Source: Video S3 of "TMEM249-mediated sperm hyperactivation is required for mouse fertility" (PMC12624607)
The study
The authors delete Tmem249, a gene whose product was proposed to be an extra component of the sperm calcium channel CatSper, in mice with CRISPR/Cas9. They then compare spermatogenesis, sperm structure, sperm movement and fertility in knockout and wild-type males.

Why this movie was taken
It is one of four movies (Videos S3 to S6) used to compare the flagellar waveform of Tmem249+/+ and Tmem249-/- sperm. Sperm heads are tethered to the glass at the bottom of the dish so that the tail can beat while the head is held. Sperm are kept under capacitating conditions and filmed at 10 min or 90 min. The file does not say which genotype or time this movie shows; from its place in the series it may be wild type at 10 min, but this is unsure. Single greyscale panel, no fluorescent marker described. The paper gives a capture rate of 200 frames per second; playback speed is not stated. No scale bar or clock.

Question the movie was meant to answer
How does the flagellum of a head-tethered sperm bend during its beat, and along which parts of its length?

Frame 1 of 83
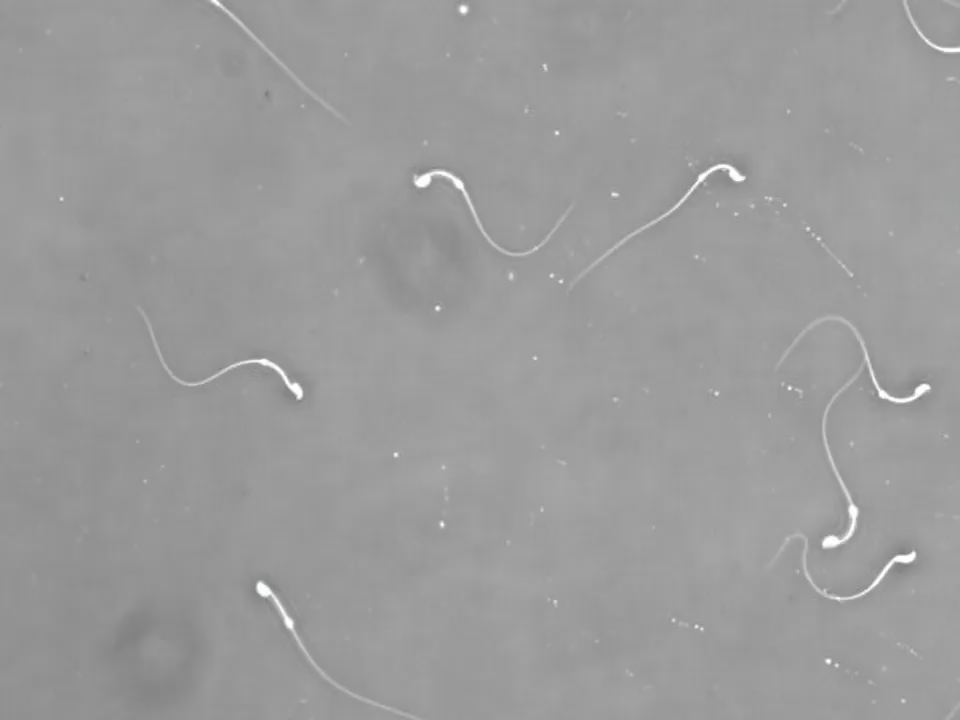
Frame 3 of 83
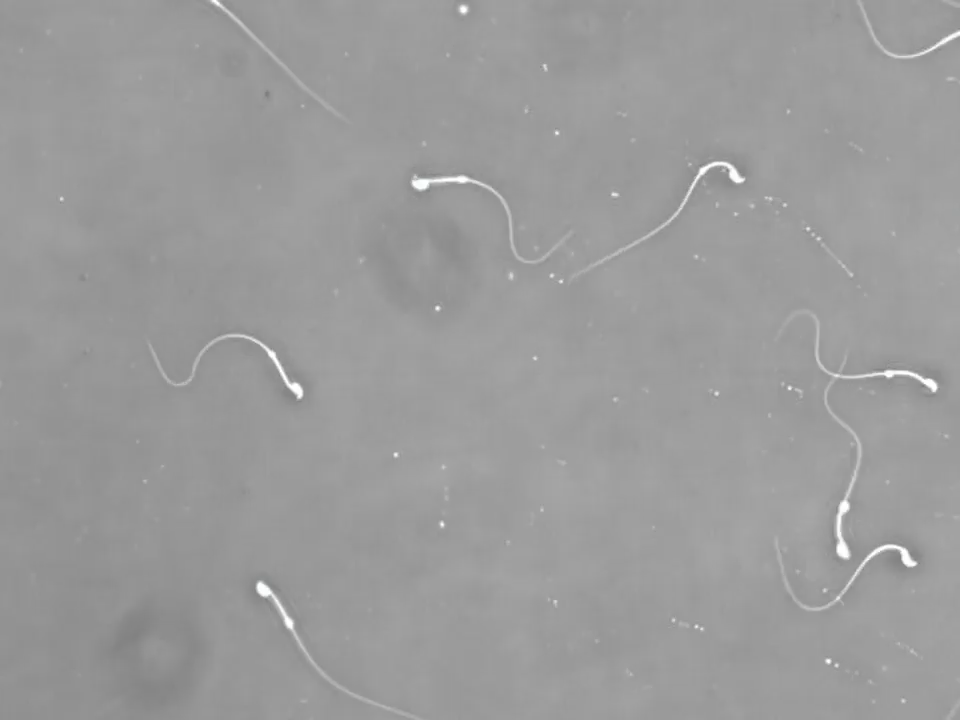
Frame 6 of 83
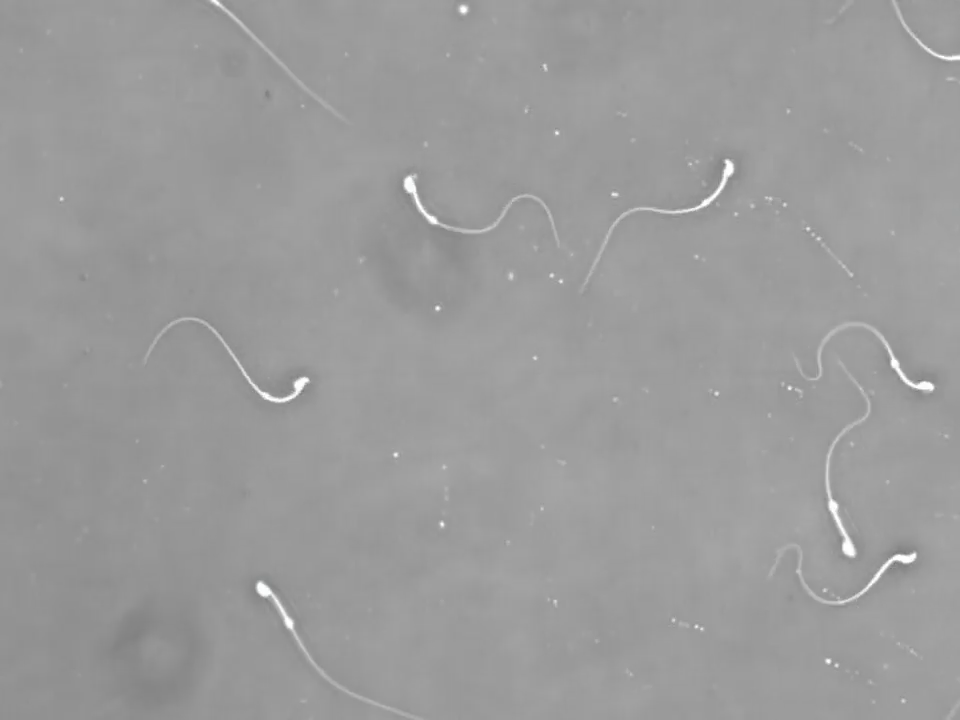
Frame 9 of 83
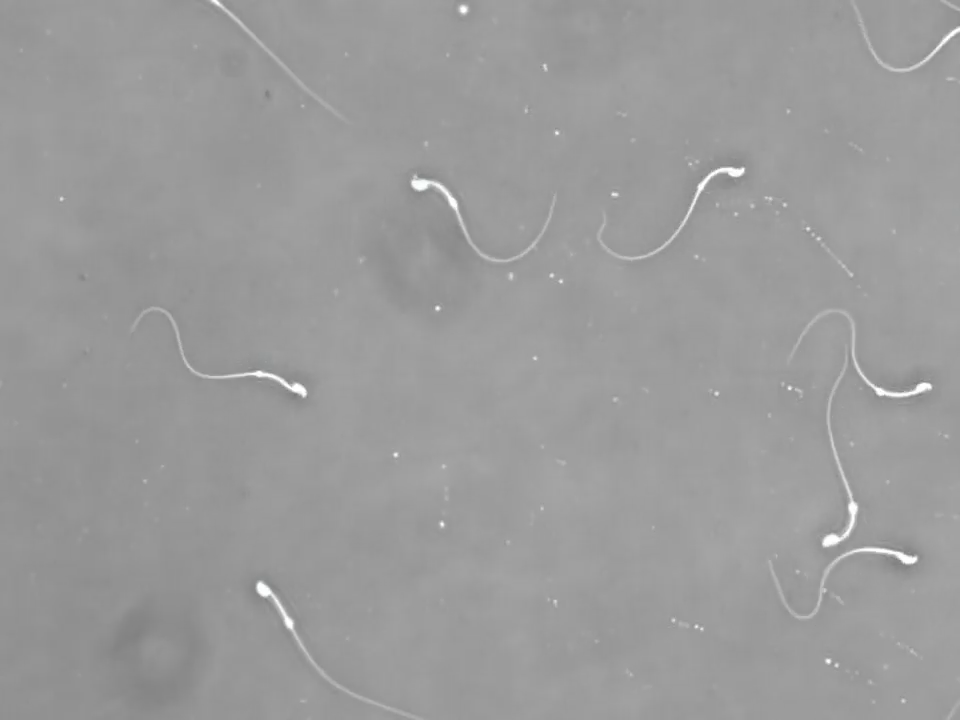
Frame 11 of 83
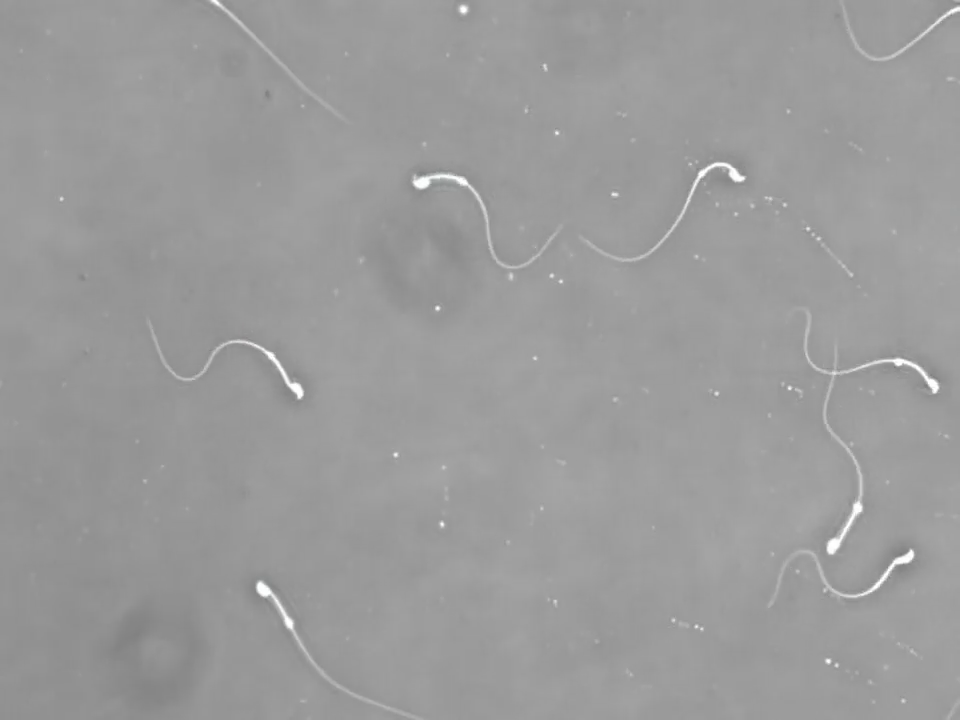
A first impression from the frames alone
Bending bias appears to flip between midpiece and principal piece, giving an S-shaped mean tail. Seen by eye: the side that arches deepest in the midpiece is not the side with the broadest bend in the principal piece. In the upper crossing cell, the deep midpiece arch (frames 24, 31, 40, 49) travels down the tail and shrinks into a narrow tip hook (22, 38, 54, 68, 83), while the shallow opposite bend widens into the large arch filling the principal piece (22-31). The left cell shows a broad principal-piece arch opposite its deep midpiece bend (5, 15, 33), and the central, central-right and lowest right cells show the matching mirror pattern (for example 10, 40, 19). The notes describe only the midpiece bias. Inference: each region may have its own static curvature of opposite sign, from regional dynein regulation or accessory-structure mechanics. A single asymmetry score per tail would cancel this out, which matters when looking for CatSper-dependent changes.

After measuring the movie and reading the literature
Mouse sperm tails average to an S shape
Averaged over many beats, all six measured head-tethered mouse sperm in this movie curve one way in the midpiece and the opposite way in the principal piece, a pattern already published for tethered mouse sperm in 2021.

A mouse sperm tail has a short stiff midpiece and a long principal piece, joined at the annulus, where these cells still carry a droplet. The first reader thought the two regions lean to opposite sides, so that the average tail is S-shaped. Stills cannot settle this, because a travelling wave always shows opposite bends somewhere.

What could not be done comes first. The cause was not tested, and neither was the effect of gluing the head to glass: one free circling cell in S4 showed no clear midpiece bias, the other could not be followed, and free swimmers in S1 and S2 are too faint to trace.

I traced each tail in every frame and averaged its curvature. In S3 all 6 of 6 measured beating cells have a midpiece mean of one sign and a principal-piece mean of the other, with confidence intervals off zero; for example -1.38 and +0.49 (x100 per pixel) in the left cell. The opposition holds in 51 of 53 single beats, in both halves of the movie and for three smoothing widths. Synthetic tails of known shape came back as made. The sign changes at 38-54 px from the head, close to the droplet. Where the hook could be read by eye, unblinded, in 4 of the 6 cells, the midpiece leans to the anti-hook side, so mirror-image cells are probably lying on opposite cheeks.

The pattern is not universal. In the other tethered movies 6 of 10 cells pass the same test: 1 of 2 in S4, 1 of 4 in S5, 4 of 4 in S6. In S5 cell c and S6 cells a and c the first part of the principal piece still leans with the midpiece. S5 cell c showed opposite signs in 0 of 4 beats. Genotype and time are unlabelled, so no claim about CatSper is made.

On cause, two immotile cells disagree: the one in S3 holds a static S, the one in S6 has a bent midpiece and a nearly straight principal piece. Passive shape, regional dynein control and attachment all remain open.

The source paper does not report it. Its text gives no mean curvature and Fig 1J overlays single beats; Figs S1-S4 do not show it. It is already in print: Nandagiri and colleagues (PMC8159377) described tethered mouse sperm whose mean shape is concave to the anti-hook side in the midpiece and to the pro-hook side in the principal piece. What remains is a confirmation in a second data set. A possible distal shift of the sign change in S6 is a weak lead, contradicted in part by S4 and S5.

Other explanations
(1) Phase sampling, duplicated or skipped frames: about 2%. For: the file repeats 6 frames and has jumps. Against: whole-cycle means agree, 51 of 53 cycles.
(2) Tracing or smoothing artefact at the head-neck: about 3%. Against: synthetic controls, three smoothing widths.
(3) Attachment to glass as a contributor: about 20%. The needed test, free swimmers, failed: in S4 one circling cell gave MP -0.18 (median 0) with PP proximal +1.17, so no clear midpiece bias; the other could not be tracked; S1/S2 tails are too faint.
(4) Projection of an out-of-plane bend: about 5%, not testable in one focal plane.
(5) Region-specific dynein bias versus passive structure: not separable here.

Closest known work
PMC8159377 (opened; Nandagiri et al., eLife 2021): tethered mouse sperm, 5 wild type and 5 Crisp2 knockout. It says that for most samples the time-averaged shape is concave in the anti-hook direction in the mid-piece and in the pro-hook direction in the principal piece, and that the asymmetric bias is not uniform across the flagellum; one knockout cell keeps one sign. Same: organism, tethering, time-averaged shape, sign pattern, hook side, occasional exceptions. Different: gene, and capacitating conditions. Nothing in the S3 finding is left as new beyond another data set.
PMC4354980 (passages opened; free mouse sperm): time-averaged shear angle, near-zero proximal asymmetry when both cheek orientations are combined; no flip in the passages read.
PMC5680276 (abstract only): human tethered sperm, average curvature versus second harmonic.

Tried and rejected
Tracing without a start-direction limit gave wrong paths in crossing frames; redone with a limit, outliers dropped (S6 cell d lost 13 distinct frames to a crossing tail). Correlation of running MP and PP means was negative in S3 (-0.45 to -0.93) but mixed in S6 and not used: the window is not a whole beat. Circling S4 cells: first tracker failed on both, second followed one. S1/S2 too faint and small.

